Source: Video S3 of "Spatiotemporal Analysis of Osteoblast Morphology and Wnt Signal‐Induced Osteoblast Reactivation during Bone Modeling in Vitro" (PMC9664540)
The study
The authors culture primary osteoblasts from the skull bones of newborn mice under differentiation conditions, in which they form bone nodules, and use live two-photon microscopy to follow cell shape, cell behaviour and collagen matrix over time.

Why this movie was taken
It is the shorter of two long time-lapses of osteoblasts at a nodule, apparently without added drug. The cells come from CAG-EGFP mice, so all of them should express EGFP (green). Collagen is detected without staining by second harmonic generation; the faint grey-white signal is probably this, but the caption does not say. The view is a single 3D rendering inside a white bounding box, seen obliquely from above. The printed clock runs from 0 to 560 min. The methods give a 15 min interval for recordings of this length, but this does not fit the clock exactly. Day of culture is not stated and there is no scale bar.

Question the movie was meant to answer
How do osteoblasts on and around the bone matrix behave over several hours, including whether they move and whether they survive?

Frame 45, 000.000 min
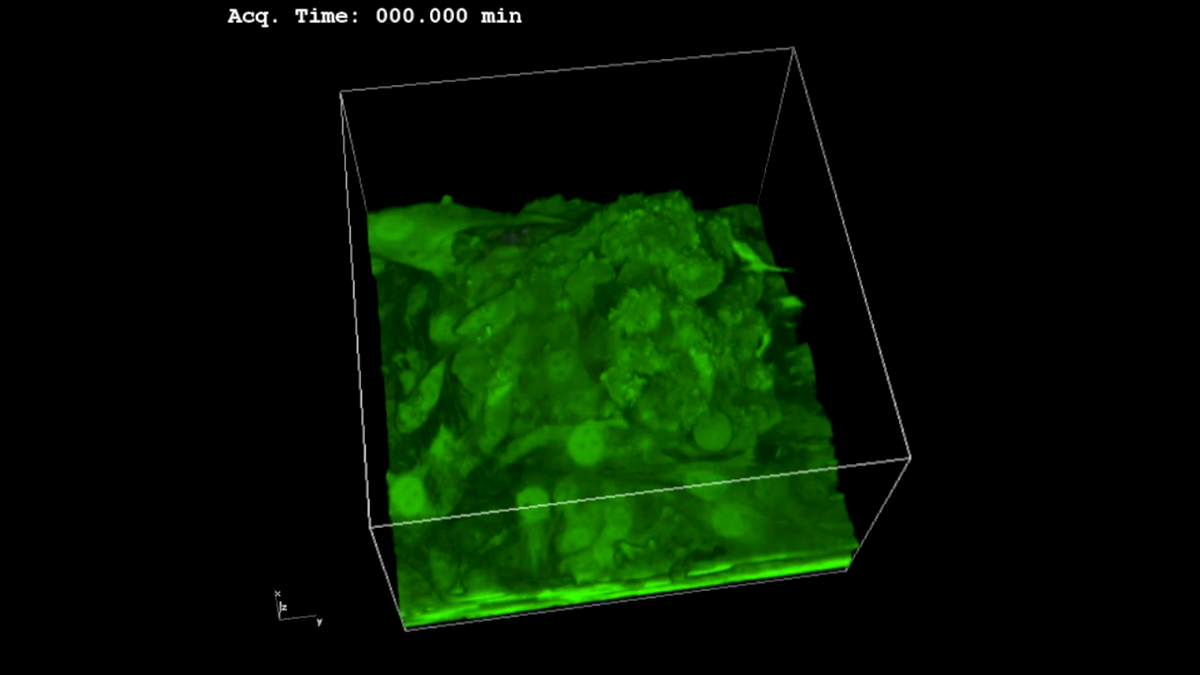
Osteoblasts from newborn mouse skull have built a bone nodule here, a mound of cells and matrix rising from the surrounding cell layer. In such cultures, osteoblasts multilayer, secrete type I collagen and mineralise it; some become buried as osteocyte-like cells, while others flatten into lining cells or die. EGFP fills the cytoplasm and nucleus of every cell, so it reports cell shape and an intact, protein-retaining cell body rather than differentiation stage.

At the start, cells cover the nodule almost completely. A faint unlabelled patch near the far side of the mound, probably collagen giving second harmonic signal, is the only matrix in view. The cells are strikingly mixed in form. Spindle-shaped and broadly spread cells lie on the flank and at the margin, as adherent cells do, whereas several on the crest have knobbly, spiky surfaces that could be active ruffles or microvilli, or blebs of cells under stress. Smooth round bodies near the foot may be cells rounded for division, loosening or dying, though those with small dark spots could be nuclei showing nucleoli.

One frame cannot separate these options. The hours ahead test which cells crawl, which hold their place, and whether any fragment or lose their EGFP.

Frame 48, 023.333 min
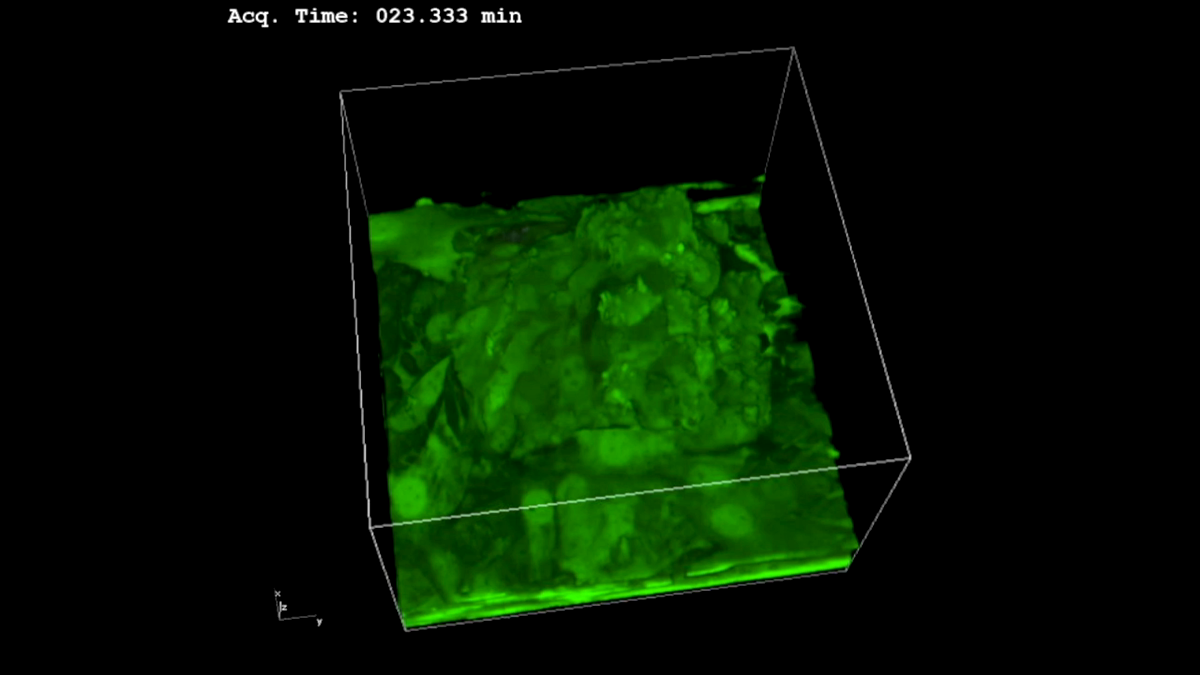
A cell at the nodule's foot is already on the move while the surface osteoblasts above it remodel their edges. At the foot, the round body with dark spots now sits inside a broad, spread cell, so it is most likely a nucleus with nucleoli, not a rounded cell. It has shifted along the foot by roughly four-fifths of its own diameter while neighbouring nuclei move far less, so the cell is probably crawling, although a nucleus can also slide within a stationary cell. The smooth, unspotted body beside it has vanished; it may have detached, flattened or been covered, and no fragments show death.

On the crest, what is probably the same knobbly cell now looks longer and more angular, with spikes gathered at its ends. Actin-driven protrusion could do this, and so could blebbing, but the cell keeps its EGFP, so its membrane is probably intact. The spindle cell on the flank and the collagen-like patch barely move.

Some outlines are cut along straight lines, as if the sample moved during the stack, so the foot cell's lost arm and the nodule's squared edge should not be read as retraction.

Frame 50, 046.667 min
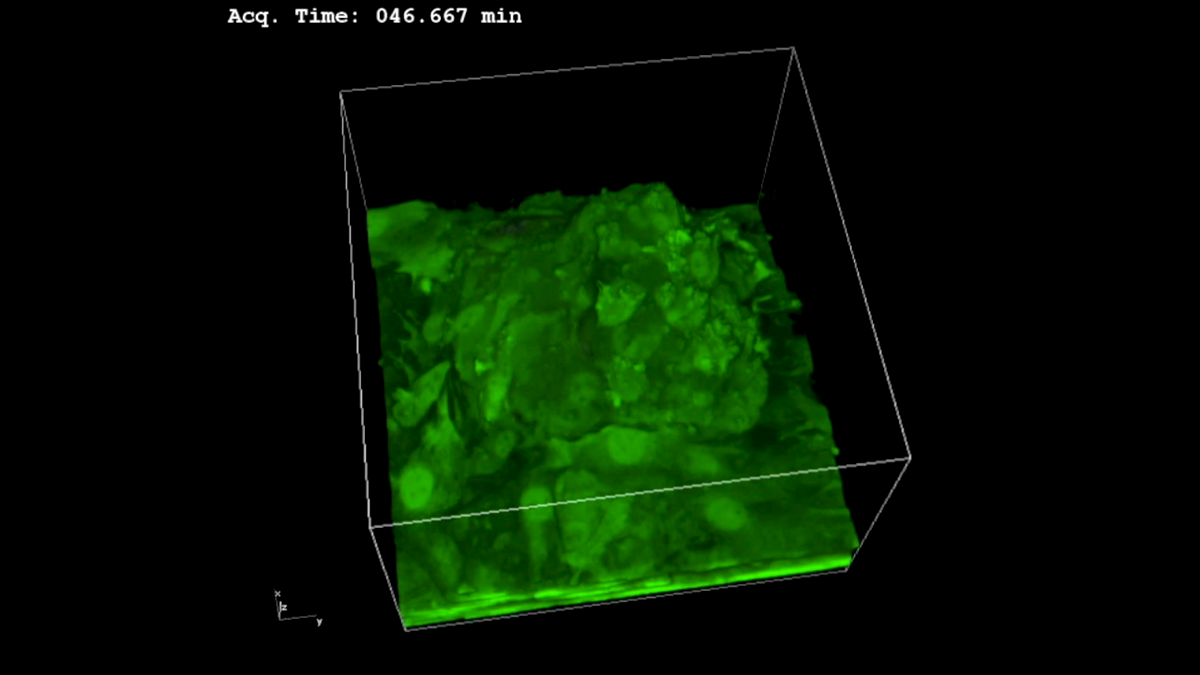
The foot cell keeps travelling while the flank cells hold their places and those on the crest go on reshaping. Its nucleus has slid further along the base of the mound, now about one and a half nuclear diameters from where it began, and the cell has drawn into a long, two-ended form with the nucleus in its thick middle, as a crawling mesenchymal cell would. Nuclei around it shift far less, so drift of the view does not explain this.

On the crest, the knobbly cell has shortened from an elongated form into a compact wedge, with spikes along its upper edge. Its neighbours stand out as separate knobbly bodies, and the smoother cover near the peak has given way to a knobbly cluster. Cortical actin and myosin could drive such changes, as could blebbing, but no cell has clearly broken up or lost its EGFP.

The flank spindle cell looks shorter and blunter, yet barely moves. A nucleus with dark nucleoli low on the mound also persists, and the collagen-like patch stays put, so cells on the nodule itself are probably held by matrix and neighbours. The surface is sampled only once in this interval, so speed within it is unresolved.

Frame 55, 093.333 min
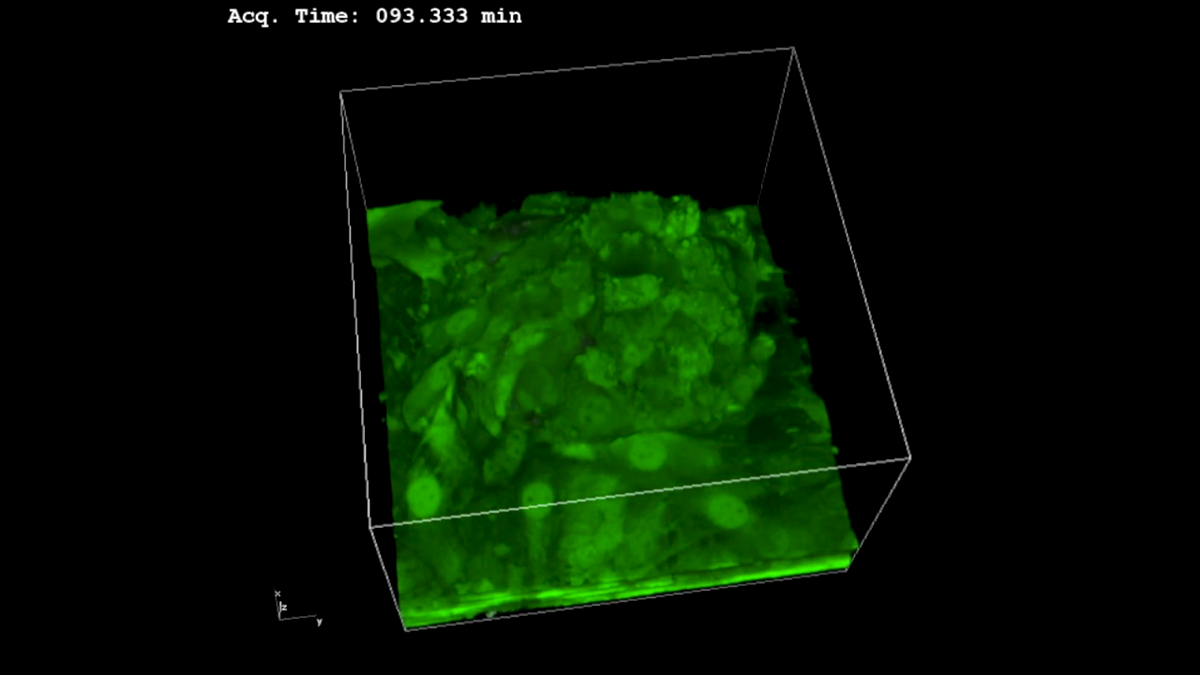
One crest osteoblast spreads and smooths while its neighbours stay budded, and the foot cell continues its migration. The knobbly wedge cell lost most of its spikes, became a smooth-faced polygon and then a low, oblong body, still strong in EGFP, which argues against terminal blebbing. Other cells on the mid-slope and behind the peak remain knobbly, so each cell changes on its own schedule. In the study's short recordings (Videos S1 and S2), osteoblasts push out and withdraw buds within seconds, and blebs in other cells last one to two minutes (PMC4632591), so each view here catches a passing state of a much faster process. A hollow separates the crest cells from the peak.

On the flank, the spindle cell looks long and tapered again, so its earlier shortening was probably reversible, unless it was partly covered. Small new collagen-like patches nearby suggest that cells have drawn apart and exposed matrix.

The foot cell's nucleus has now moved more than two of its own diameters along the cell's axis since the start, and the cell's opposite end has narrowed and seems pinched off, as a trailing tail would. No cell clearly dies.

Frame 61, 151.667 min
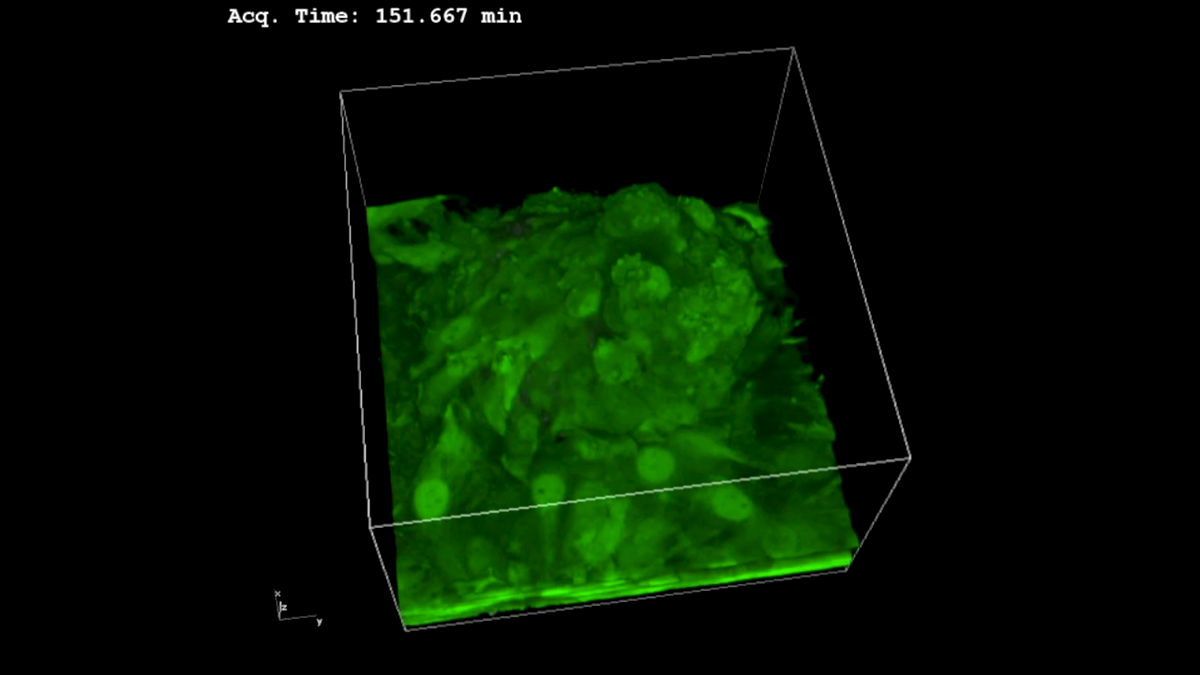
The crest osteoblasts have become knobbly again while the nodule keeps its overall form, so surface roughness comes and goes rather than progressing to breakdown. Where the smooth oblong cell lay, a cell, probably the same one, bears a cluster of buds at one end, then becomes more compact. Beside it, the cobblestone cover becomes a rougher raised mass. Cycles of cortical contraction and protrusion could cause this, but buds also suit non-lethal blebbing, and long gaps between views make cell identity uncertain.

On the flank, the spindle cell narrows and the collagen-like patches beside it enlarge, consistent with retraction exposing matrix. A spread cell at the far margin opens a gap in its sheet.

The foot nucleus moves away from the mound relative to its neighbours, but the "pinched-off tail" stays behind and changes shape independently, so it may be another cell rather than a trailing tail. A rounded body at the mound's edge disappears; detachment, flattening or death remain possible, without clear fragmentation.

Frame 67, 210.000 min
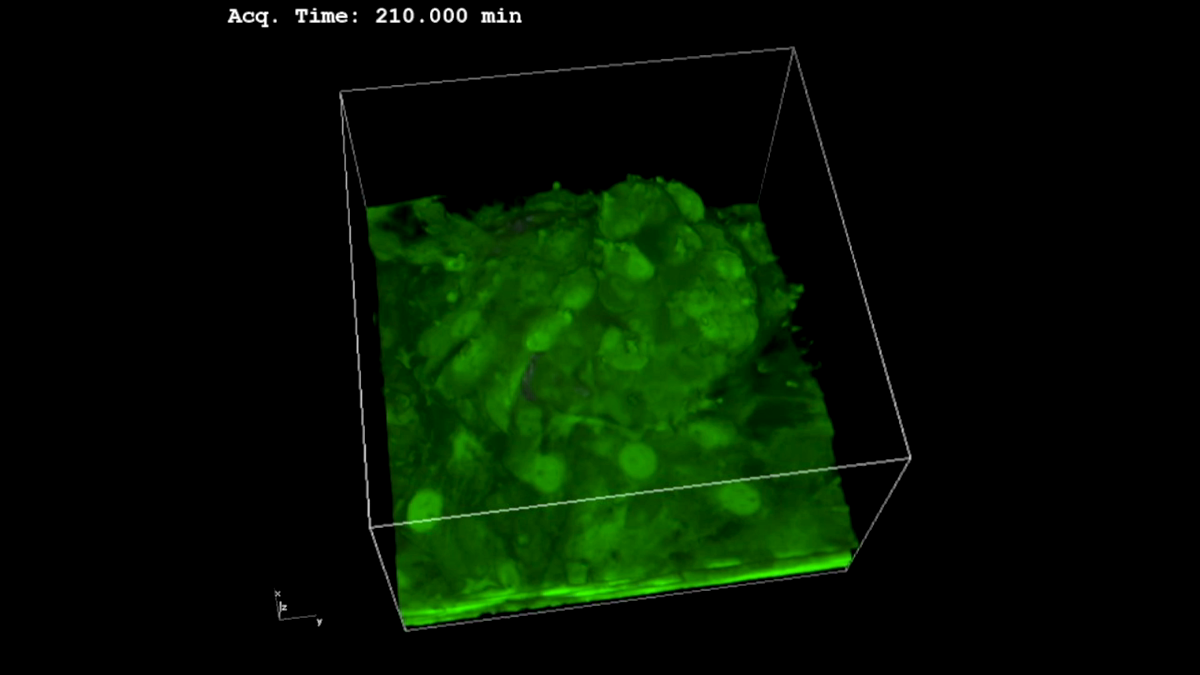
The foot osteoblasts change course individually, and some crest cells smooth again while others stay lumpy. The outermost nucleus starts to move away from the mound as the streaked, triangular cell body behind it shrinks to a remnant, consistent with rear retraction. The foot nucleus that had been travelling along the base turns back, so its cell has reversed. A third nucleus, in a cell with a slender tail, shifts toward the mound by nearly a nuclear diameter. These differing directions favour cell movement over drift of the whole view.

On the crest, the budded cell first becomes a broader wedge, then a smaller, tapered body with few buds. The rough mass beside it partly resolves into smoother mounds that keep their EGFP. This supports reversible cortical activity, though two sampled steps cannot resolve its speed.

On the flank, the spindle cell's lower end dims and a plump body appears at its upslope end. Probably the cell body is moving as the tail retracts, though a neighbour could have surfaced. Beside it, the collagen-like patch is now a larger crescent, while a smaller patch downslope is no longer exposed. A far-margin cell is no longer visible; retraction, covering or loss are possible, without clear evidence of death.

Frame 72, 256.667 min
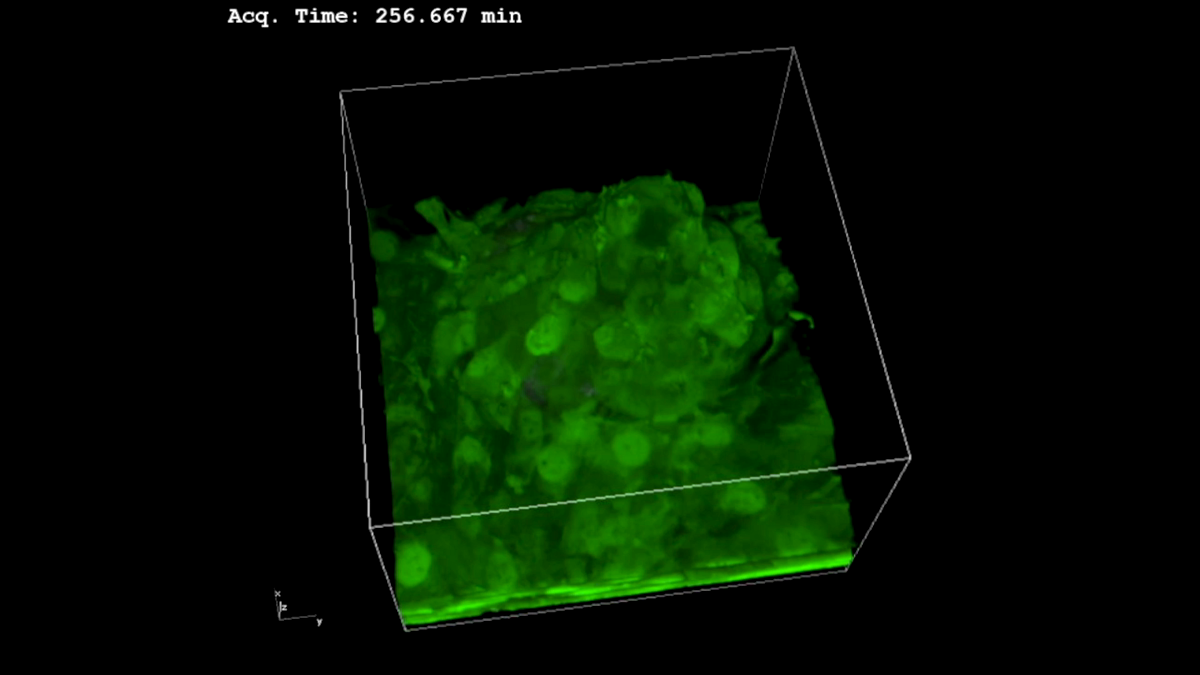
The osteoblasts are exchanging long, narrow shapes for compact ones on the flank, while the outermost foot cell keeps migrating. The flank cell body has shortened into a bright oval as its trailing strip beside the collagen-like patch fades. Because the body gains no ground upslope, retraction and rounding now fit better than the travel I suggested. Retained EGFP argues against lysis, but early death or division cannot be excluded. Its downslope neighbour spreads into a polygon, and the larger collagen-like patch changes outline, probably as cell edges shift over it.

Nearer the middle of the slope, a notched cell first grows a ragged fringe and then becomes smooth-sided, another reversible surface cycle. The crest's separate mounds merge into a more continuous cover.

The outermost nucleus travels farther from the mound, mostly in the second of two steps, while two neighbouring nuclei shift slightly toward it, again favouring individual motility. At both edges of the sheet, gaps and slender projections become clearer, suggesting loosening or retraction.

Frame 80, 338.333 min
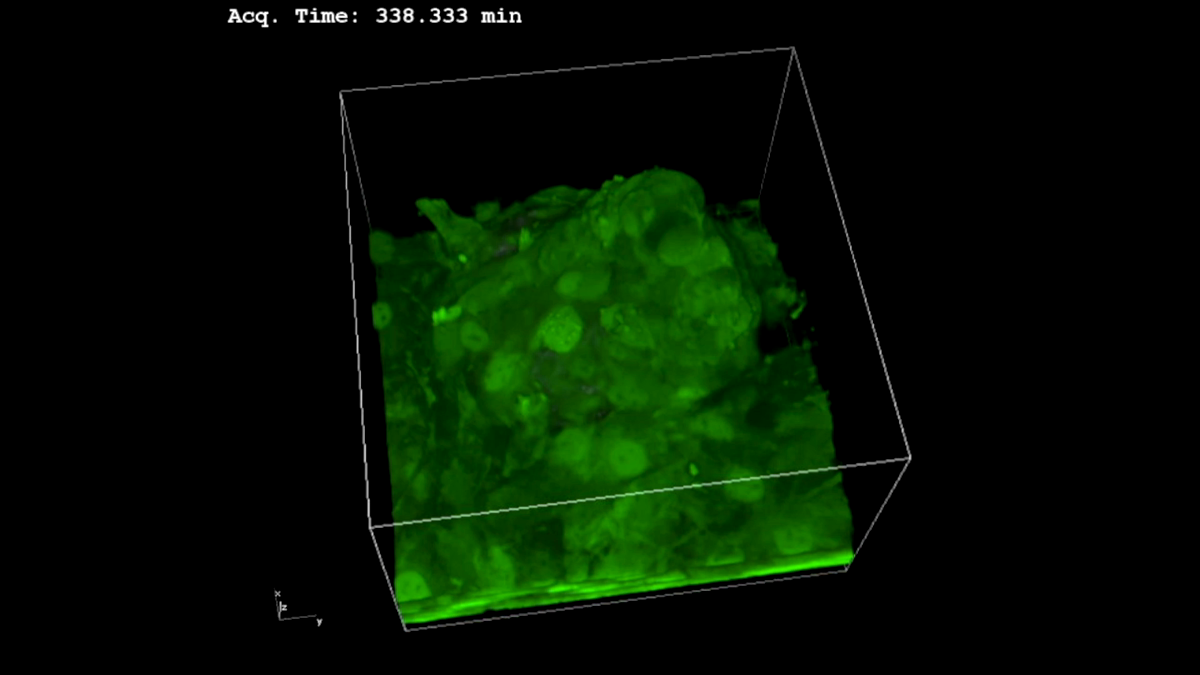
Osteoblasts on the flank are cycling between rounded and elongated states, and the nodule begins to part from the sheet at one side. The oval flank cell stretches upslope until it meets its neighbour, then draws back into a rounder body with a speckled surface. It has neither divided nor lost its EGFP, so the earlier rounding was probably reversible contraction, although the speckling could be ruffles, small blebs or vacuoles. The notched mid-slope cell spreads into a triangle, roughens and becomes angular again. On the crest, a bulky cell extends into the hollow and narrows it, while the mound stands a little higher and the slit beside its base opens into a hole.

Downslope, the polygonal cell shrinks and the collagen-like patch becomes broader and more diffuse, probably because cell edges have withdrawn. At the foot, the tailed cell becomes a rod, then rounds up beside its neighbour, closer to the mound. The outermost nucleus reaches the border of the imaged volume and is cut by it, so its journey can no longer be followed.

Compact EGFP-bright bodies appear late. Those on the flank sit on cell edges that were already bright, so they are probably contracted cell margins; a separate one at the foot could be a shed fragment or debris.

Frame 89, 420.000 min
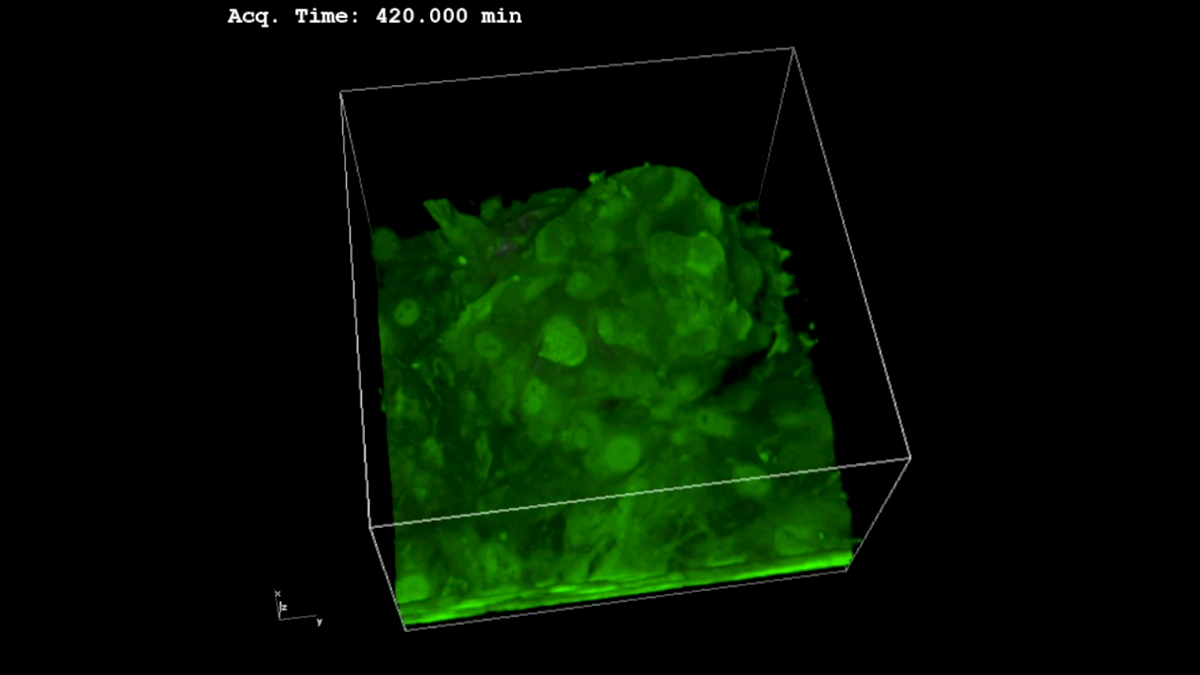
The flank osteoblasts stay alive through another shape cycle, close over exposed matrix and begin to migrate. The round, speckled cell smooths, becomes scalloped, then smooths again and draws out a short point, keeping its EGFP without dividing, which fits cortical activity or non-lethal blebbing better than apoptosis. The collagen-like patch below it shrinks and is nearly hidden by the end, probably by spreading cells rather than degradation. Downslope, a cell with a spotted nucleus travels toward the foot by more than a nuclear diameter while the round cell stays put. A nucleus at the sheet's edge advances toward the mound.

On the crest, a bulky cell gives way to a broad hollow, and its neighbour briefly carries small, bright buds before smoother raised cells stand there. The mound rises, and the hole at its base lengthens into a cleft. At the mound's flank margin, a bright body is replaced by a taut strand along a cell edge, as contracting cells would form, so a cell tip is likelier than a fragment.

The tailed foot cell, now against the mound, becomes small, irregular and dark-spotted, and by the end its nucleus can no longer be recognised. It may have slipped beneath other cells or died; this view cannot say which.

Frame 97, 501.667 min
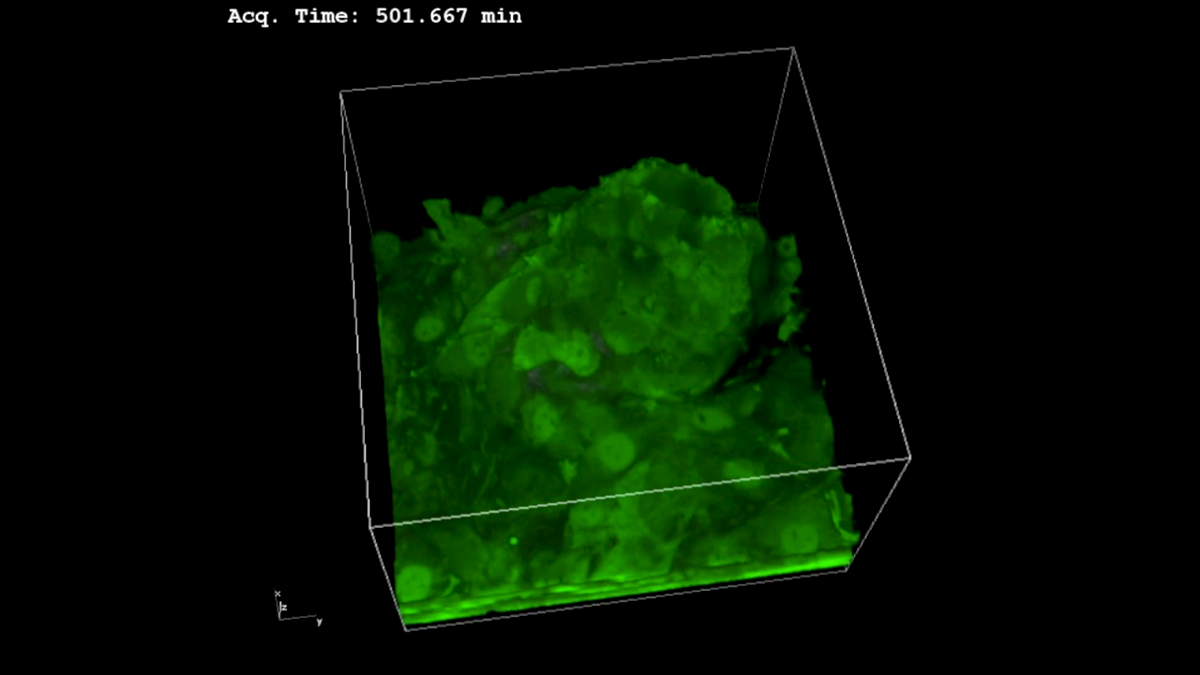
The flank osteoblast keeps its EGFP and now sends out a broad lobe. Rounded with a short point at first, it extends a knobbly arm away from the crest, which then fills out into a smoother lobe nearly as large as the body. What looks like the nucleus stays in the original half, so actin-driven spreading or the start of migration fits better than cytokinesis, although a neighbour joining it cannot be excluded. Collagen-like matrix reappears beneath the arch and beside the body, supporting my reading that it had been covered, not degraded.

This cell is not alone in moving. Downslope, the spotted nucleus travels about another nuclear diameter toward the foot, and the nucleus at the opposite sheet edge continues toward the mound by a similar distance while its neighbours barely move, strengthening the case for migration.

On the crest, the distinct raised cells give way to a rounded, finely bumpy cover, with small buds along its rim. The gap between mound and sheet widens, leaving edge cells isolated, as would follow if the nodule were contracting away from the sheet. New spiky EGFP-positive bodies at the foot may be cell tips or fragments; death remains unproven.

